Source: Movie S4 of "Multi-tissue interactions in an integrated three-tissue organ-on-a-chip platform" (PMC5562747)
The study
The authors build human liver, heart and lung tissue models, link them by fluid flow in small chambers, and test how each tissue responds to drugs alone or in combination with the others.

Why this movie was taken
It is one of a set of cardiac organoid recordings under different drug conditions; this one is labelled propranolol and epinephrine. The organoid is a spheroid of about 1,000 cells, human iPS cell-derived cardiomyocytes with 10% human cardiac fibroblasts. Propranolol is a beta blocker; epinephrine is a beta-adrenergic agonist. In the matching experiment, 0.1 µM propranolol was given overnight (18 h), then 0.5 µM epinephrine. The label does not mention liver; we infer the cardiac-only group with a blank liver module. Single panel, filmed with a camera built onto the chip; no fluorescent marker is described, and colour reports nothing specific. No clock or scale bar; frame interval not stated. Many frames are repeats (about 334 distinct of 1,002). The authors use beating as the readout.

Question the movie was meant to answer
Does the organoid contract under this drug combination and, if so, how often and how regularly?

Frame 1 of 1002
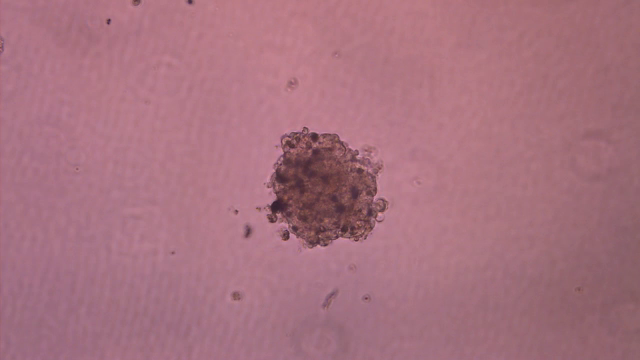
The cardiac organoid is a ball of about 1,000 human iPS cell-derived cardiomyocytes with 10% cardiac fibroblasts, small enough to work as one miniature muscle. In such tissue, cardiomyocytes typically depolarise spontaneously, pass the impulse through gap junctions, and shorten when calcium entering the cell triggers further release from internal stores; fibroblasts supply matrix that holds the cells together and carries force. Epinephrine normally speeds this rhythm: beta-adrenergic receptors raise cAMP, which accelerates pacemaker depolarisation and calcium cycling. Propranolol occupies the same receptors without activating them, so the test is whether 0.1 µM, given overnight in the matching experiment, still restrains the response to 0.5 µM epinephrine. With the liver module presumably blank, no hepatocytes would be clearing the propranolol.

At this moment the cells hold together as one compact aggregate, its thick core blocking most of the transmitted light. Rounded cells bulge from its rim, and a few sit loosely attached or lie free nearby; these are probably poorly integrated or dying cells, as are perhaps the dark patches, though no viability marker tests this. A single frame cannot show whether the muscle is contracted or relaxed, so this outline serves only as the reference for later shortening.

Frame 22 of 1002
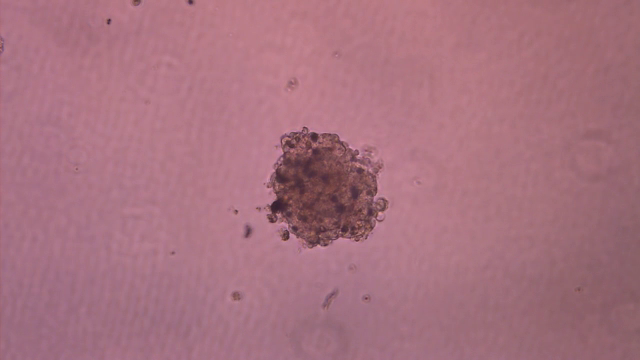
The organoid rests for most of this stretch and begins to contract at its very end. Through about frame 19 its outline, the rounded cells on its rim and the dark patches inside keep their positions relative to one another and to the free cells nearby. From about frame 21 the interior and rim start to shift together, away from the lower-left side, while the free cells stay put. So far the shift is only a few tenths of one percent of the organoid's diameter, too little to see by eye, but its sudden start sets it apart from slow settling.

The simplest reading is that the cardiomyocytes were in diastole, with calcium pumped back into the internal stores and the myofilaments relaxed, until pacemaker-like cells reached threshold. A start that involves most of the tissue almost together is what gap-junction-coupled cells would produce, although neither voltage nor calcium is recorded here. The outline before frame 19 can serve as the resting shape. One pause and one onset give no rate, and so say nothing yet about the propranolol block.

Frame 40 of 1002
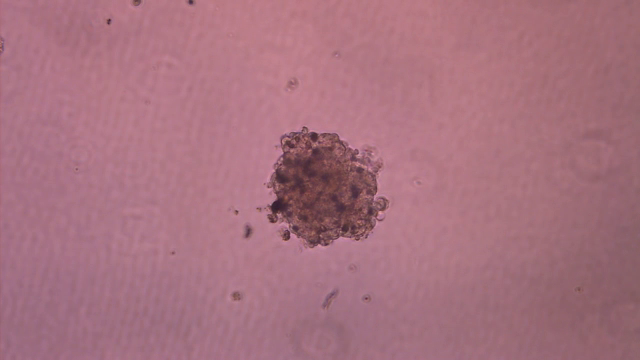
The organoid makes a clear, coordinated beat here. The shift that began near frame 21 grows until about frame 33, when the lower-left dark patch has moved inward, the opposite rim outward, and the interior between them in the same direction, by about 1% of the organoid's diameter. The free cells nearby do not move, so the motion belongs to the tissue. By frame 40 roughly two thirds of it has reversed.

Cardiomyocytes are probably shortening as calcium released from their stores engages the myofilaments, and then releasing as that calcium is pumped back. The silhouette does not shrink during the beat; it widens by a little under 1% along the line between the lower-left patch and the opposite rim. Shortening along the viewing direction, with the incompressible tissue bulging sideways, could give this, as could uneven pulling against a point where the organoid touches the substrate. The beat is weak as seen from this side, and a single one gives neither a rate nor a test of the propranolol block.

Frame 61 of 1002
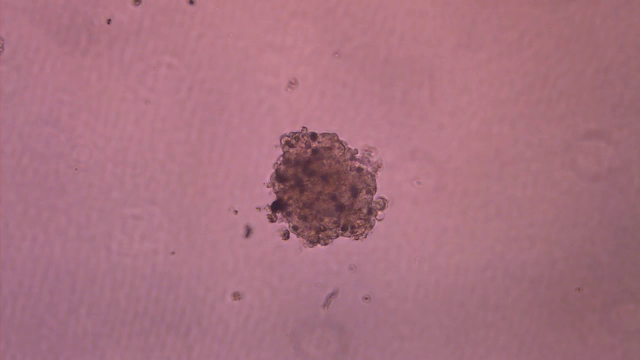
The organoid finishes relaxing from its beat. The lower-left patch, the interior and the opposite rim all drift back together, quickly at first and then with a slow tail, and their side-to-side position is regained by about frame 55. No second contraction follows, so the beat is a single, brief event with a pause after it.

The cardiomyocytes are probably pumping calcium back into their stores and releasing their cross-bridges, while stretched matrix and neighbouring cells restore the shape. The slow tail suggests a viscous, fibroblast-supported tissue or lingering cross-bridges, which this recording cannot tell apart.

The organoid does not settle in quite the same orientation. It ends turned by about half a degree, with the rounded cell on the opposite rim displaced by roughly 1% of the diameter while the lower-left patch stays nearly in place. The beat may have slipped the organoid slightly around a contact near that patch. Without a repeat, neither rate nor regularity can be read.

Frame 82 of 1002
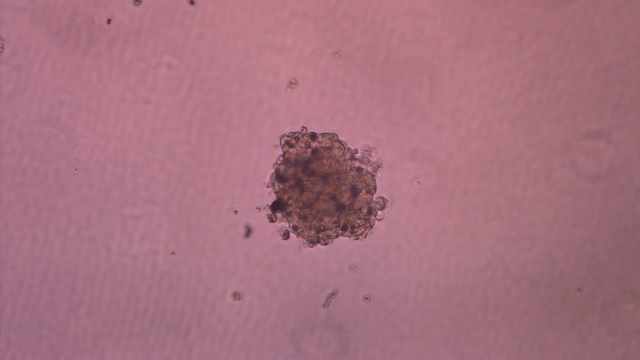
The organoid stays mechanically quiet through this interval: the dark patch and rounded cells at its lower-left edge, the opposite rim and the internal dark patches hold their places to within a fraction of a percent of the diameter. The beat that peaked near frame 33 has not yet been followed by another, so the pause after relaxation is already longer than the contraction itself.

The cardiomyocytes are probably in diastole, with cytosolic calcium low and few cross-bridges pulling, while pacemaker-like cells depolarise slowly toward threshold. Propranolol occupying beta receptors would be expected to keep epinephrine from raising cAMP and hastening that depolarisation. A pause of this length is compatible with that, but a slow untreated organoid would look the same, and a second beat is needed before any interval can be measured.

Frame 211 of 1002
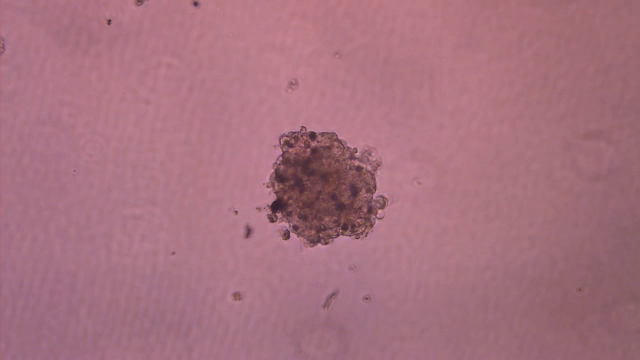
The organoid beats twice in this interval, with contractions that begin near frames 100 and 180 and peak near 111 and 191. Both repeat the first beat: the lower-left patch moves inward, the opposite rim outward and the interior with them, by about 1% of the diameter, while the free cells nearby stay put. Each shift peaks about 12 frames after it starts, is half undone within a further 6 or so, and fades over roughly 40 frames in all. The three beats so far are about 80 frames apart, so the cardiomyocytes are following a rhythm.

Calcium release is probably driving each brief shortening, and its reuptake lets stretched matrix restore the shape. The projected area at rest is unchanged, so no contracture or compaction is building up. The organoid does keep turning slightly about its lower-left side, about a third of a degree with each beat, perhaps slipping around a contact there.

Spontaneous pacing with long pauses is compatible with beta blockade, because propranolol should limit epinephrine's acceleration and leave intrinsic pacemaking intact. It does not yet show block.

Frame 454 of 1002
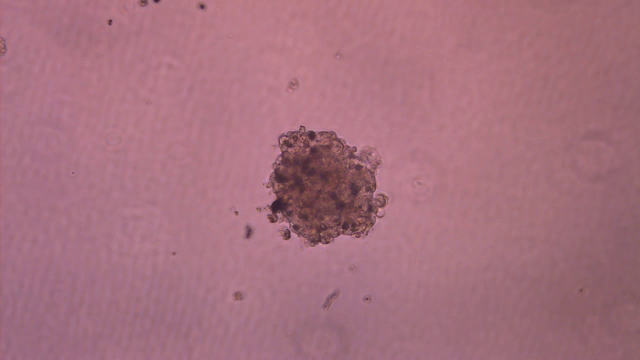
The organoid keeps its rhythm, beating three times, with peaks near frames 269, 353 and 433. These follow the previous beat at intervals of about 78, 84 and 80 frames, with none missed or added. Each beat has the same size and direction as before, about 1% of the diameter, while the free cells nearby hold still. The last starts near frame 422; about 40% of its shift remains at 445, and it is still fading when the interval ends.

The upper and opposite sides and the interior move a few frames before the lower-left and lower edges. Impulse spread from a pacemaker region could cause this, and so could force passing through soft tissue to a dragging edge.

The projected area of the relaxed organoid stays the same, which is compatible with complete calcium reuptake between beats. Its orientation does not: it has turned nearly another degree, in smaller steps with each beat, as if a contact were coming to equilibrium.

Regular beats with long pauses fit pacemaking that epinephrine is not driving hard, but an organoid that is slow by nature would look alike.

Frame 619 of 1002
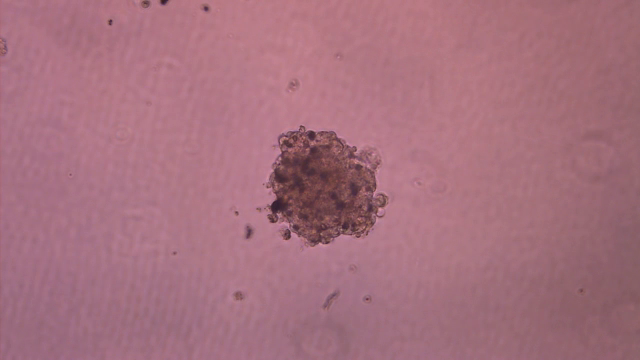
The organoid still contracts spontaneously, with two beats peaking near frames 515 and 597, each about 82 frames after the one before. The beats have neither strengthened nor fused into sustained tension. In the second, the interior and the upper and opposite sides begin to shift near frame 585, the lower-left patch follows within a few frames, and by 599 the patch lies inward and the opposite rim outward, while the free cells nearby hold still. About a third of the shift remains at 609 and it is nearly gone by the end of the interval, so cardiomyocytes are probably still completing calcium release and reuptake.

Both rims and the interior move in much the same direction, so most of each beat shifts the aggregate bodily; a small widening, which enlarges the projected outline by about 1% early in the beat, is added to this. A stronger region deforming a softer side is one explanation, and pulling against an attachment is another.

The slow turning has almost stopped. Steady beating with clear pauses is compatible with propranolol restraining epinephrine, though it does not demonstrate block.

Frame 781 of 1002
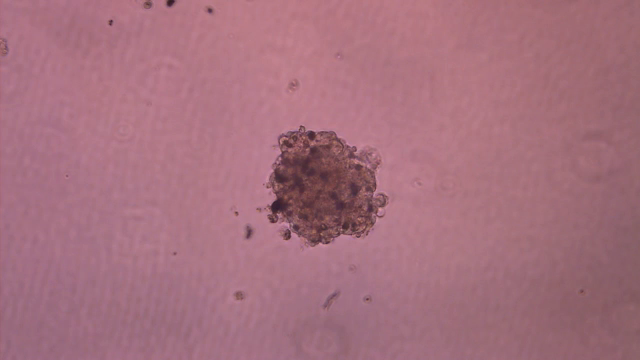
The cardiac organoid keeps contracting without building up tension or losing its resting shape. It beats twice, peaking near frames 679 and 763, at intervals of about 82 and 84 frames. Between them it rests until about 749; the interior then starts to shift, and by 763 the lower-left dark patch lies inward and the opposite rim outward, while nearby free cells hold still. Roughly 40% of the shift remains at 773, and most is gone by 781. Size, direction and time course match the earlier beats, so impulse spread and calcium cycling are probably unchanged.

Ten beats have now come at intervals of about 78 to 84 frames. Such regularity points to one dominant pacemaker region, or to tightly coupled cells, without competing sites that would produce extra or dropped beats. The later intervals are slightly longer than the first, so the rhythm may be slowing a little.

A steady rhythm with full relaxation is compatible with propranolol restraining epinephrine-driven cAMP, but without this organoid's own untreated rate it could be intrinsic.

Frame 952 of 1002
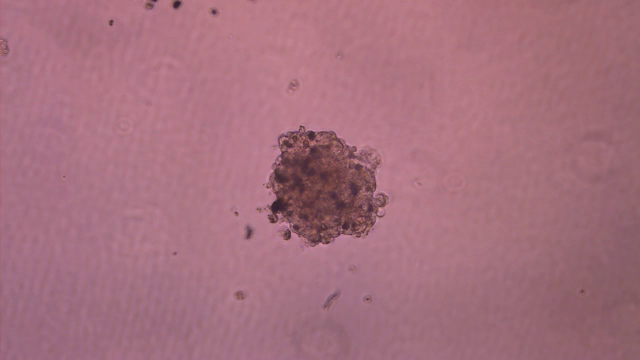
The cardiac organoid is still contracting at much the same strength, with beats peaking near frames 845 and 929, so the rhythm is neither failing nor accelerating late in the recording. Before the second beat it rests until about 917; the interior and the upper and opposite sides then shift, and by 929 to 931 the lower-left dark patch has moved inward and the opposite rim outward, while the free cells nearby hold still. More than a third of the shift remains at 942, and relaxation is nearly finished by 952. The resting outline keeps its projected area, which suggests that calcium reuptake and cross-bridge release are keeping up.

Twelve beats now lie about 81 frames apart on average, varying by only about 2 frames. The interval has crept from about 80 frames early on to 83 or 84 here. That small slowing is the opposite of what building adrenergic drive would cause; cooling, drug exposure or pacemaker drift could each explain it.

Stable beating under epinephrine is compatible with propranolol holding cAMP signalling down, but this organoid's rate before the drugs is still needed to show block.

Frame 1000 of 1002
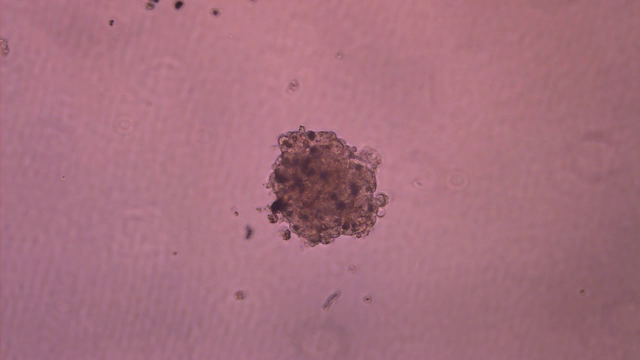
The cardiac organoid finishes relaxing and then rests. After the slow tail of the beat that peaked near frame 929, its lower-left dark patch, the rounded cells on the opposite rim and the internal dark patches keep their places relative to the nearby free cells, still unmoved at frame 999. The cardiomyocytes are probably in diastole, with calcium back in their stores while pacemaker-like cells drift toward threshold.

This pause fits the rhythm and is not a failure of it. The last beat began near frame 918 and recent onsets have been 82 to 84 frames apart, so the next contraction is due at the very end of this interval.

Overall, the organoid contracts weakly but very regularly, relaxes fully, and keeps its resting size under both drugs. That is compatible with propranolol restraining epinephrine, since a strongly driven pacemaker would leave shorter pauses. Beats per minute depend on an unstated frame rate, and actual block remains undetermined from this organoid alone.

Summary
The cardiac organoid works as a small, self-paced muscle. Cardiomyocytes in such tissue normally fire spontaneously, spread the impulse through gap junctions and shorten when internal calcium is released. Here it beats weakly and regularly, resting between beats. Twelve complete contractions peak near frames 33, 111, 191, 269, 353, 433, 515, 597, 679, 763, 845 and 929, about 81 frames apart, and a thirteenth is just starting at frame 1001. In each beat the lower-left edge moves inward, the opposite rim outward and the interior with them, by about 1% of the diameter, while free cells nearby stay put. The shift peaks about 12 frames after onset and has faded almost completely by about 40. Calcium reuptake is probably keeping up, since beat size holds and the resting area does not change. Propranolol should blunt epinephrine's cAMP-driven acceleration; slow, steady beating is compatible with that.

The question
Largely answered. The organoid contracts under this drug combination, regularly, with intervals of 78 to 84 frames and no missed or extra beats. If playback is real time at 30 frames per second, the rate is about 22 beats per minute. That frame rate is not stated, but is plausible: the authors' group plotted similar organoids at 300 frames per 10 s and reported 30 beats per minute at baseline and 42 with 500 nM epinephrine (PMC5618030), and the companion epinephrine movie would then give about 41. On the same assumption, the companion baseline movie gives about 24 and the metabolized-propranolol movie about 31. This organoid therefore beats at about half the rate of the one given epinephrine alone and close to baseline, as effective block would predict. Each movie shows a different organoid, with no before-and-after recording, so this supports block without proving it. Propranolol alone halved the beat rate of another human iPS cardiomyocyte line only at about 1 µM (PMC4690607), so a direct slowing by 0.1 µM seems less likely.

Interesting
1. The rhythm slows slightly, from about 80 frames per beat over the first five intervals to about 83 over the last five. I am fairly confident of this. The epinephrine and metabolized-propranolol movies also slow, from about 41 to 45 and from 57 to 60 frames, so cooling on the stage or pacemaker drift may be likelier than this drug pair. Timestamped, temperature-controlled recordings with vehicle controls would test it.

2. The organoid's silhouette does not shrink when it contracts; its area grows by about 1%, and the upper and opposite sides move a few frames before the lower-left and lower edges. This could mean shortening along the viewing direction, a dominant contractile region, delayed impulse spread, or pulling against an attachment. I am confident of the pattern, not its cause. Fast calcium or voltage imaging with volumetric displacement mapping would separate these, as would freeing the organoid.

3. The organoid slowly turns by almost 3 degrees about its lower-left side, mostly in the first 400 frames and largely in steps with the early beats. The lower rim's inward creep comes from this turning and not from compaction. Beating may ratchet the organoid around a sticky contact until forces balance; that is a guess, and slow medium flow, hinted at by a slight drift of free cells, could help. Comparing free and anchored organoids, with and without a myosin inhibitor, would test it.

